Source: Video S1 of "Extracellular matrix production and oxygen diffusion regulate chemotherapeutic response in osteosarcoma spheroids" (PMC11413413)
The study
The authors grow two mouse osteosarcoma lines, highly metastatic K7M2 and less metastatic K12, as spheroids of 5,000 or 10,000 cells at 21% or 5% oxygen, and examine their matrix, mechanics and response to doxorubicin.

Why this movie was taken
It is a representative example of the mechanical test. One K12 spheroid (10,000 cells, 21% oxygen) sits on an anvil in a PBS bath and is compressed by a steel platen attached to a tungsten microbeam. The movie is a screen recording of the MicroTester software: test settings at top left, controls and log at lower left, camera view of the spheroid at lower centre, and on the right three plots (force against time, displacement against time, force against displacement). No fluorescent marker is used. The settings read 25% ramp, 30 s load, 0 s hold, 30 s recover, one repetition, data at 5 Hz; initial size 303.7 µm. No scale bar; playback speed is not stated.

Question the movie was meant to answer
How does a single spheroid respond, in shape and in recorded force, when it is compressed and then released?

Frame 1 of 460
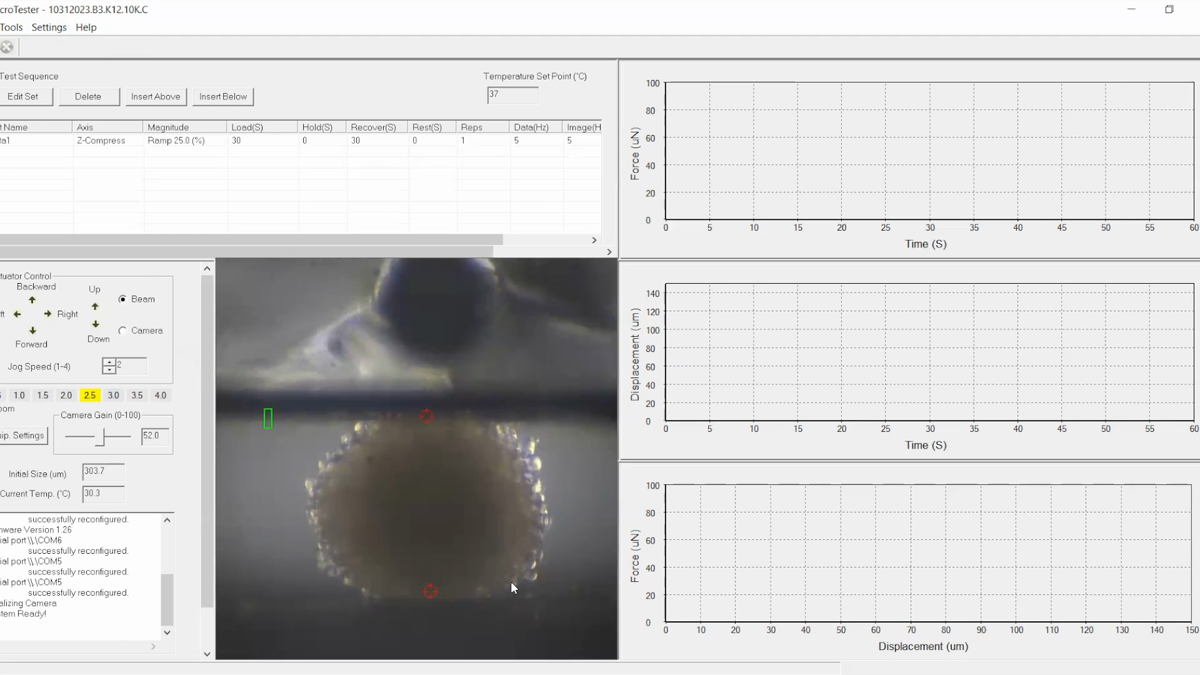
The K12 spheroid is a small tumour-like tissue whose mechanics come from cells and matrix together. In such aggregates, cortical actomyosin, cell-cell adhesions and secreted matrix such as collagen and fibronectin give elasticity, while rearranging cells and fluid squeezed between them add viscous, time-dependent behaviour. The test squeezes the spheroid between platen and anvil; bending of the tungsten beam reports its resistance. A 25% ramp on 303.7 µm means about 76 µm in 30 s, then 30 s of release. That is too fast for growth or new matrix, so it should mainly probe existing structure: how stiffly the spheroid resists, and how much shape it regains.

At present the spheroid is at its starting state, with all three plots empty. It spans the gap from platen to anvil, so it is touching or nearly touching both. It is a cohesive mass, dense enough to block most transmitted light, though this cannot show whether the core is hypoxic or dead. Rounded, refractile cells stud its sides, probably less tightly integrated than those inside. It is already about a third wider than tall, perhaps from its growth shape, settling or slight contact load. The bath reads 30.3 °C, below the 37 °C set point.

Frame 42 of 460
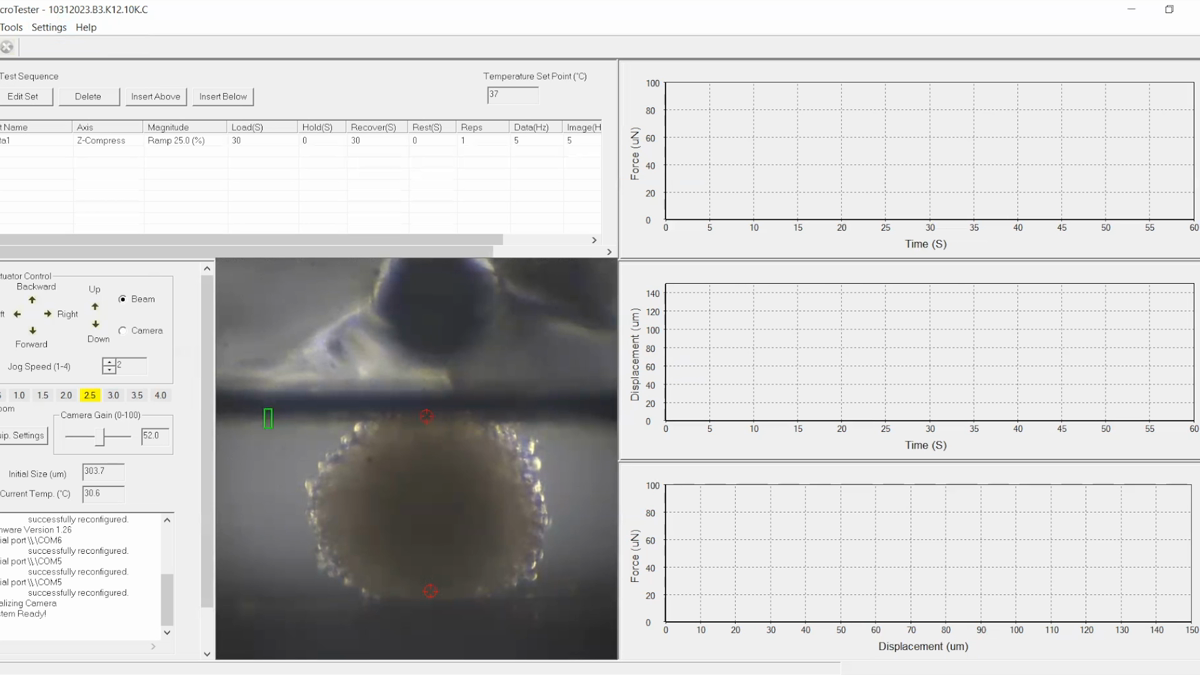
The spheroid is still at rest and holds its shape: its outline, its height between platen and anvil and the rounded cells along its sides are unchanged, and the three plots remain empty, so loading has not begun.

This gives a useful baseline. With no visible creep, any contact load from the platen and the tissue's own small weight in PBS are probably balanced by cell cortices, adhesions and matrix, at least over this short wait, whose true length is unknown. Flattening or spreading that starts with the ramp can therefore be credited to compression rather than to ongoing settling. The loosely set surface cells also stay attached, so the spheroid is not shedding cells in the bath.

The bath has warmed only from 30.3 to 30.6 °C, probably too little to alter cell contractility noticeably, so the test is about to start below body temperature.

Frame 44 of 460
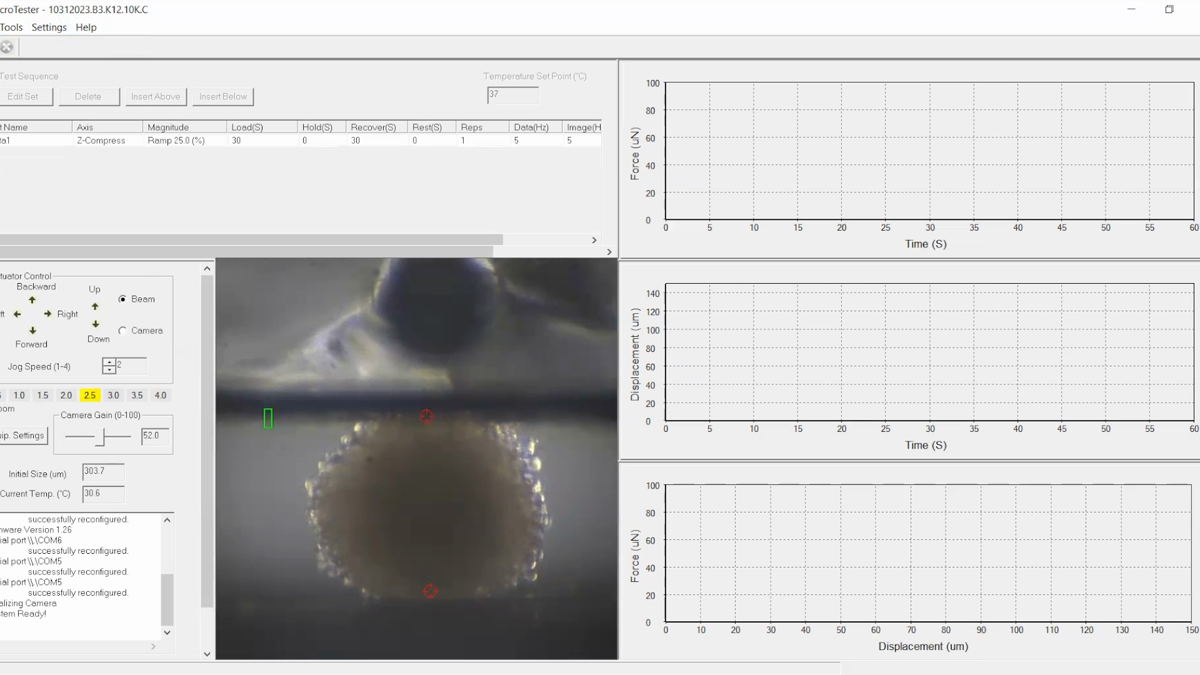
The spheroid has not yet responded: its outline, its height between platen and anvil and the rounded cells on its flanks are the same as before. The test itself, however, appears to have been started, because the sequence-editing controls are now locked while all three plots remain empty. This is therefore effectively the last view of the tissue in its unstrained, or at most lightly preloaded, state.

From here the ramp should impose about 2.5 µm of shortening per second, close to 1% of the spheroid's height. At that rate, cell cortices, adhesions and matrix would probably deform together first, with cell rearrangement and fluid movement relaxing some of the stress as loading continues. None of this is visible yet, and the still-unchanged bath reading of 30.6 °C gives no reason to expect a thermal change in the cells at the onset.

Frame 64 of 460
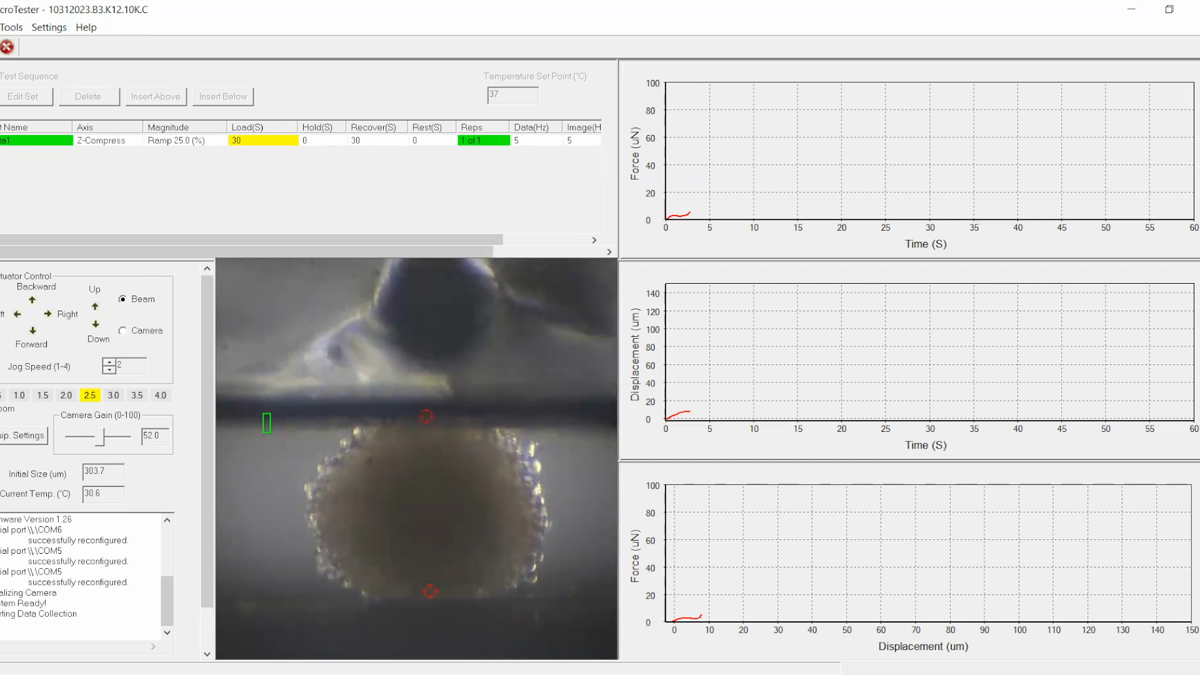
The spheroid is now being compressed and has begun to push back, though only weakly. About 3 s into loading, the platen has moved down roughly 8 µm, just under 3% of the tissue's height, and the recorded force has reached only about 5 µN.

Force rises to about 2–3 µN, nearly levels off, then turns up again. A soft start like this would fit the platen first flattening the loosely set, rounded cells at the curved top, so that contact area grows before the cohesive interior carries much load. Incomplete initial contact, or small errors in tracking the beam, could give the same shape, and the last upturn is too brief to call stiffening.

The sides have not measurably widened, and the flank cells stay attached. At nearly constant volume, widening should be only 1–2% here, too little to judge, so this cannot yet separate sideways bulging from fluid being squeezed out.

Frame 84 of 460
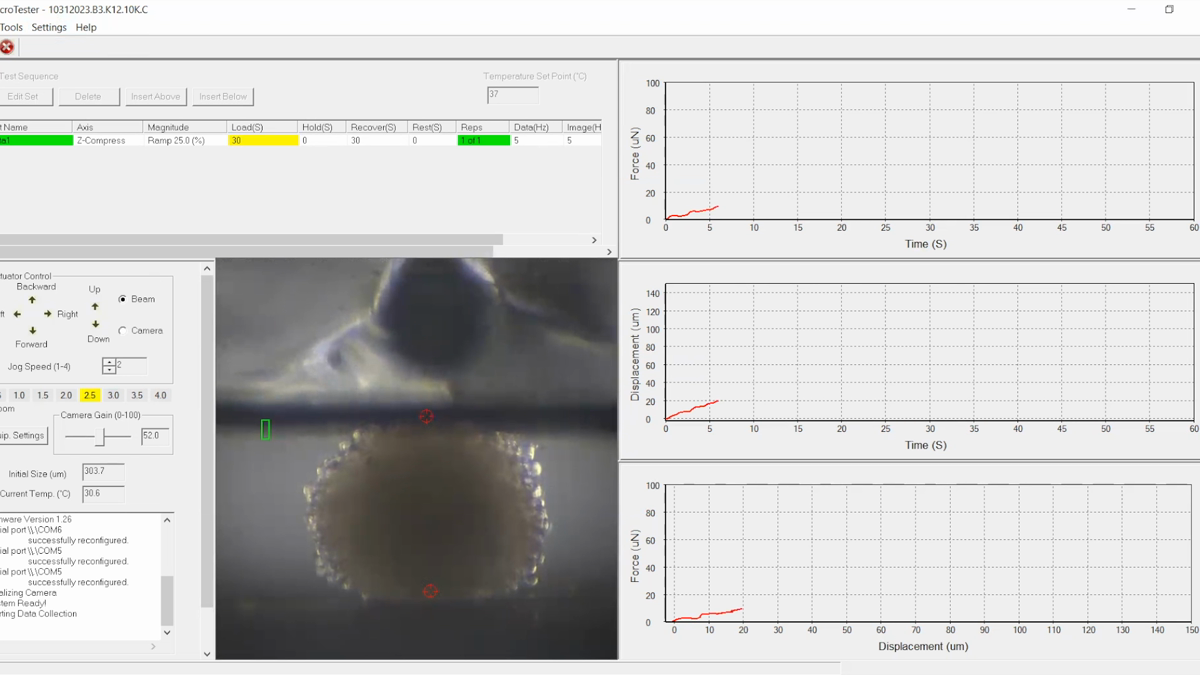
The spheroid keeps resisting in rough proportion to how far it is squeezed. By about 6 s the platen has moved down about 20 µm, or 6–7% of the spheroid's height, and force has risen to about 10 µN. The average resistance is still near 0.5 µN per µm, so the earlier upturn was not the start of sustained stiffening. Cortices, adhesions and matrix are probably sharing this modest load, but the curve cannot separate them.

Force climbs in small steps, and one sharp rise comes while measured displacement barely changes. This suggests uneven beam tracking more than abrupt cell slippage, and weakens the case for reading the soft start as surface-cell flattening. Shortening is also running ahead of the 2.5 µm/s I assumed.

The upper shoulder and its attached cells are pushed toward the anvil, while the equator shows no clear widening. Constant volume would predict only about 3% widening by now, so fluid loss cannot be inferred. No cells visibly detach.

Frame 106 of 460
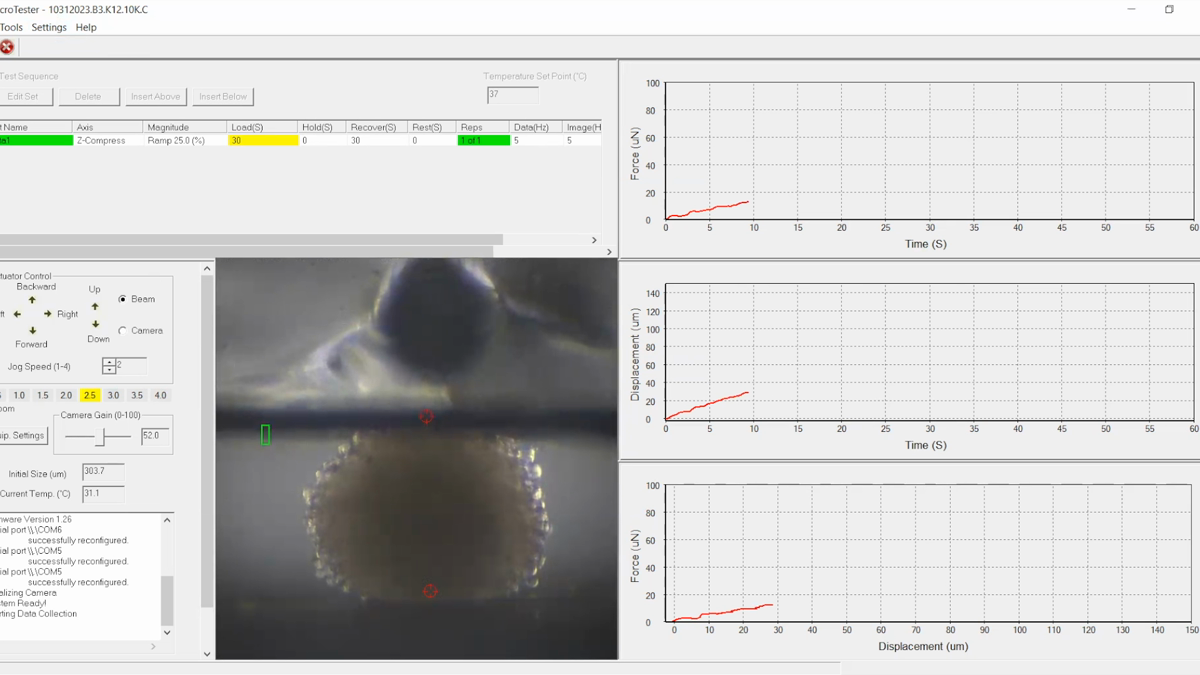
The spheroid is still yielding smoothly, with no sign of stiffening. By about 9.5 s it has been shortened by roughly 29 µm, over 9% of its height, yet it pushes back with only about 13 µN. Over this interval, resistance added about 0.3–0.4 µN per µm, slightly below the earlier average, though the stepwise trace makes that difference uncertain. A purely elastic sphere should resist more steeply as its contact area grows. The nearly straight curve may reflect already flattened contact faces, or stress relaxing as cells shift and fluid moves during loading; in breast tumour spheroids, creep after a sudden squeeze has a time constant of about 4 s (PMC5699838), fast enough to act within this ramp.

The tissue is deforming at both faces. The platen closes on the upper shoulders, while the underside settles onto the anvil and is already about 7% wider near its base. Rounded flank cells move with the tissue without detaching, so their adhesions hold at this strain. The equator has widened by only about 1%, against about 5% expected for uniform deformation at constant volume. Because the rounded ends are filling out first, that shortfall is not by itself evidence of fluid loss.

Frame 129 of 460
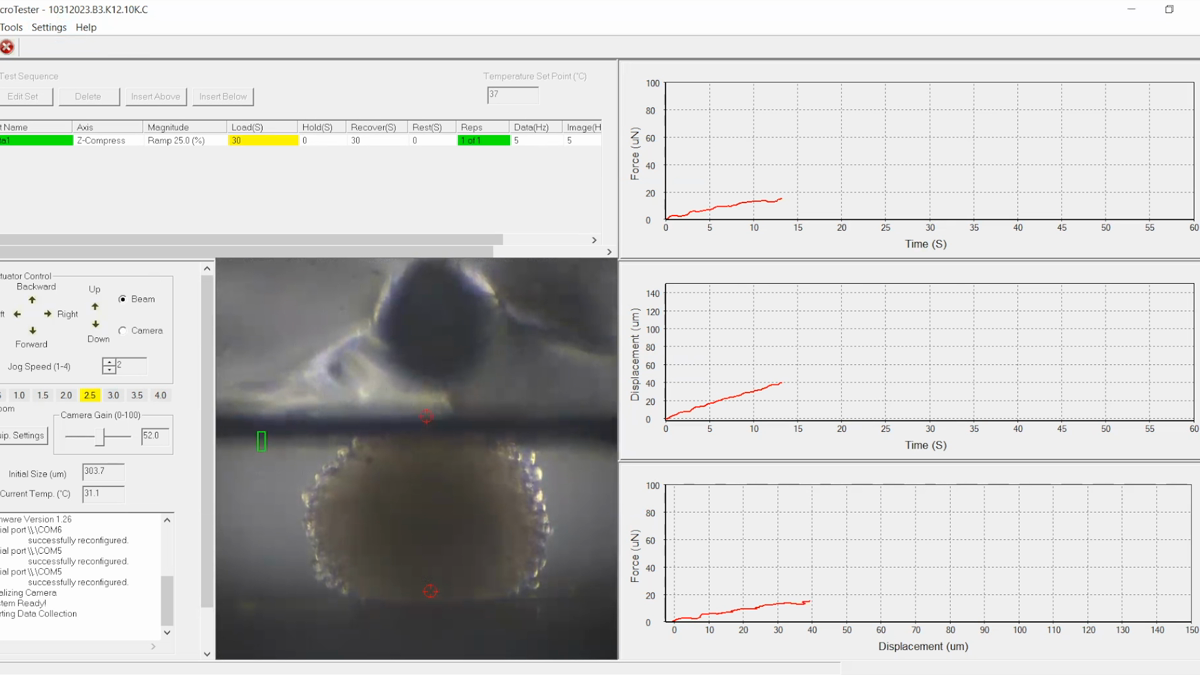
The spheroid keeps giving way with little extra resistance. By about 13 s it has shortened by roughly 40 µm, about 13% of its height, yet force has reached only about 15 µN. The last 11–12 µm added just 2–3 µN, so resistance has fallen to about 0.2 µN per µm. Force hardly rose between about 10 and 12.5 s despite continued shortening at about 3 µm/s, then stepped up slightly.

Cells shifting past one another or fluid draining could relieve stress nearly as fast as loading adds it. The outline shows no sudden slip or tear, and similar steps earlier probably came from tracking, so this is not evidence of yielding.

The equator is now bulging measurably, by nearly 2%, and the tissue near the anvil is about 8–9% wider than at rest. Constant volume under uniform deformation would predict about 7% everywhere. The spheroid is therefore turning from a ball toward a drum: its upper and lower shoulders take up much of the displaced tissue, so the small equatorial bulge hints at fluid loss only weakly. Flank cells stay attached.

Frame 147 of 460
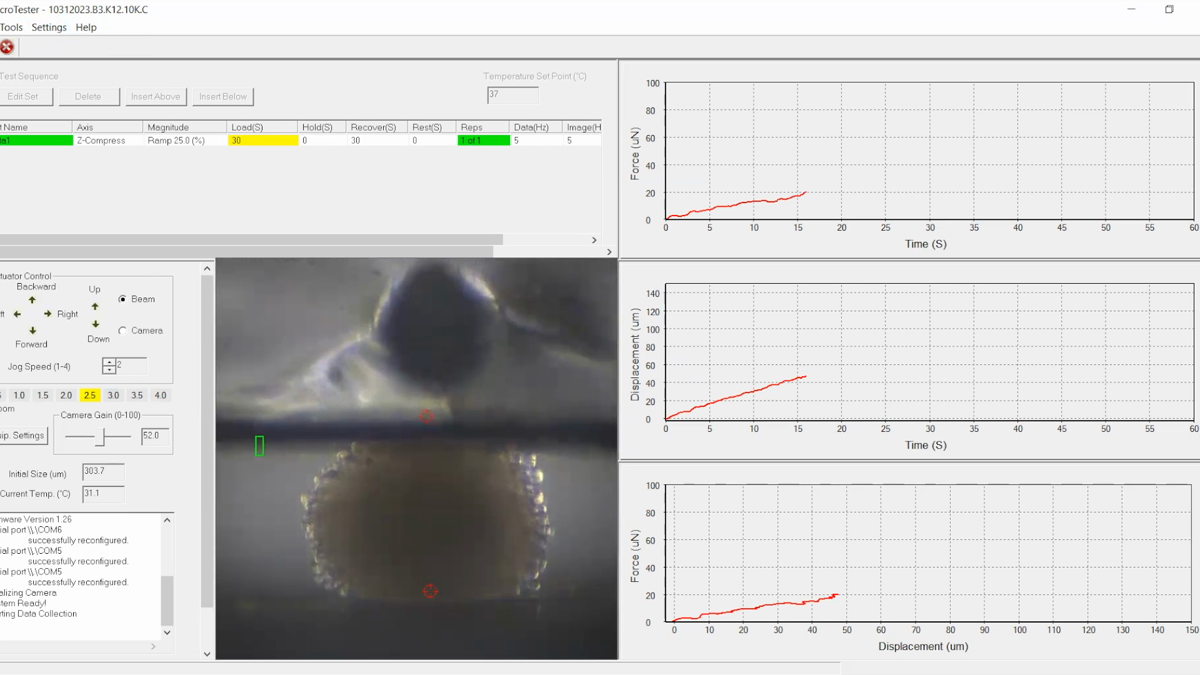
The spheroid is pushing back more firmly again, so the near-plateau was temporary. By about 16 s it has shortened by roughly 47 µm, 15–16% of its height, and force has reached about 20 µN. The last 7–8 µm added about 5 µN, or 0.6–0.7 µN per µm, roughly three times the previous interval. Part of that is another abrupt force step at almost constant displacement, so tracking probably exaggerates it. The average since the start is still only about 0.4 µN per µm, which means the fall to 0.2 that I noted was local, not lasting softening.

If the stiffening is real, the platen may be engaging more of the shoulder tissue, or cells and matrix may be packing together and carrying more load. Faster relaxation through cell rearrangement or drainage is now less needed to explain the curve.

The equator goes on bulging and is now 2–2.5% wider than at rest, against about 9% expected for uniform deformation at constant volume, while the base has spread by about 9–10%. Upper flank cells descend with the tissue, lower ones are pressed toward the anvil, and all visible ones stay attached.

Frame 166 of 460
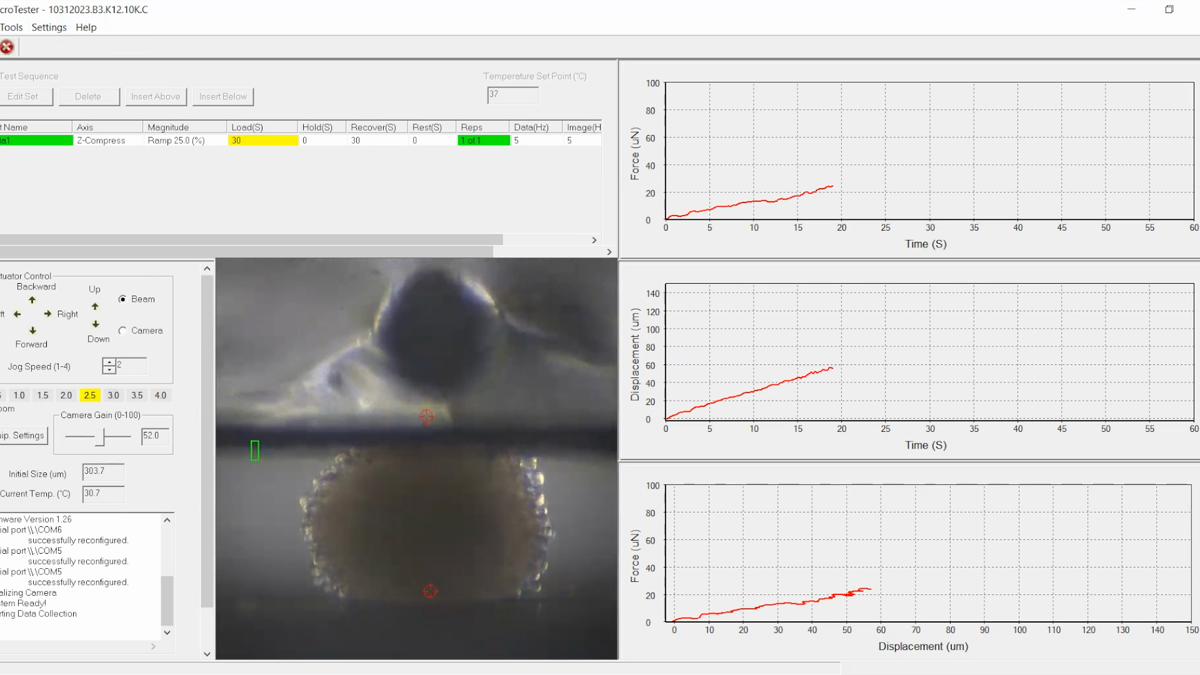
The spheroid is gradually becoming harder to squeeze, though only modestly. By about 19 s it has shortened by roughly 56 µm, 18–19% of its height, and pushes back with about 24–25 µN. The last 9–10 µm added 4–5 µN, so the 0.6–0.7 µN per µm I noted before was partly a local step. Still, resistance since 13 s averages about 0.5 µN per µm, against 0.4 over the first 40 µm. Force stalls near 20 µN before rising again, and the curve backtracks slightly in places, which points to tracking jitter rather than cell slippage.

This gentle upturn fits shoulder tissue being recruited under the platen and cells and matrix packing closer; the movie cannot separate the two.

The upper flank cells ride down with the tissue without detaching. The equator has widened by about 3% in total, against about 11% expected at constant volume under uniform deformation, but the tissue just above the anvil is now 11–12% wider. Fluid loss remains plausible, though filling of the shoulders and base clearly accounts for part of the shortfall and bulging along the viewing axis could account for more.

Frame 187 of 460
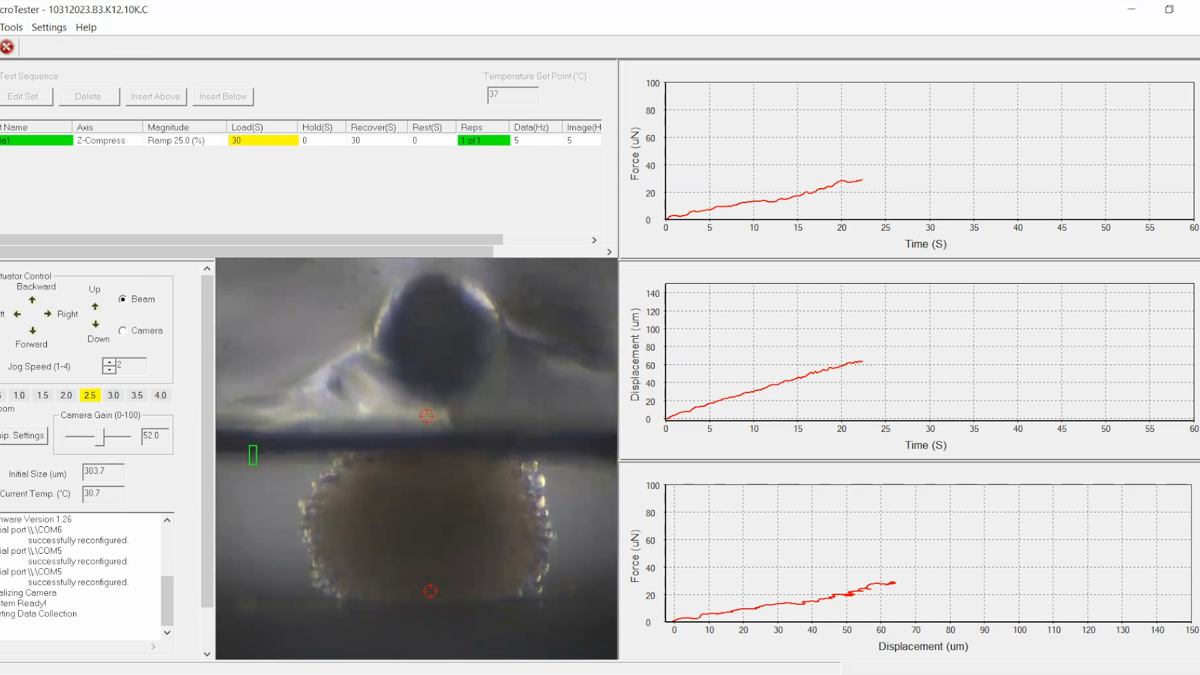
The spheroid is still resisting a little harder as it is squeezed, but the force has just levelled off again. By about 22 s it has shortened by roughly 64 µm, 21% of its height, and pushes back with about 29 µN. Nearly all of the 4–5 µN gained came by about 20 s. Force then stayed near 28–29 µN while the platen advanced another 6 µm or so.

Cells sliding past one another or fluid draining could briefly relax stress this way. The outline shows no slip or tear, however, and similar stalls have ended in renewed rises, so this is not evidence of failure. Averaged since 13 s, resistance is nearly 0.6 µN per µm, which supports the gentle stiffening.

The upper flank cells now crowd beneath the platen, still attached, and the spheroid looks more drum-like, consistent with shoulder tissue being recruited at both faces. The equator has widened further, to about 4% beyond its resting width, against 12–13% expected from uniform, constant-volume deformation, so fluid loss remains possible but unproven.

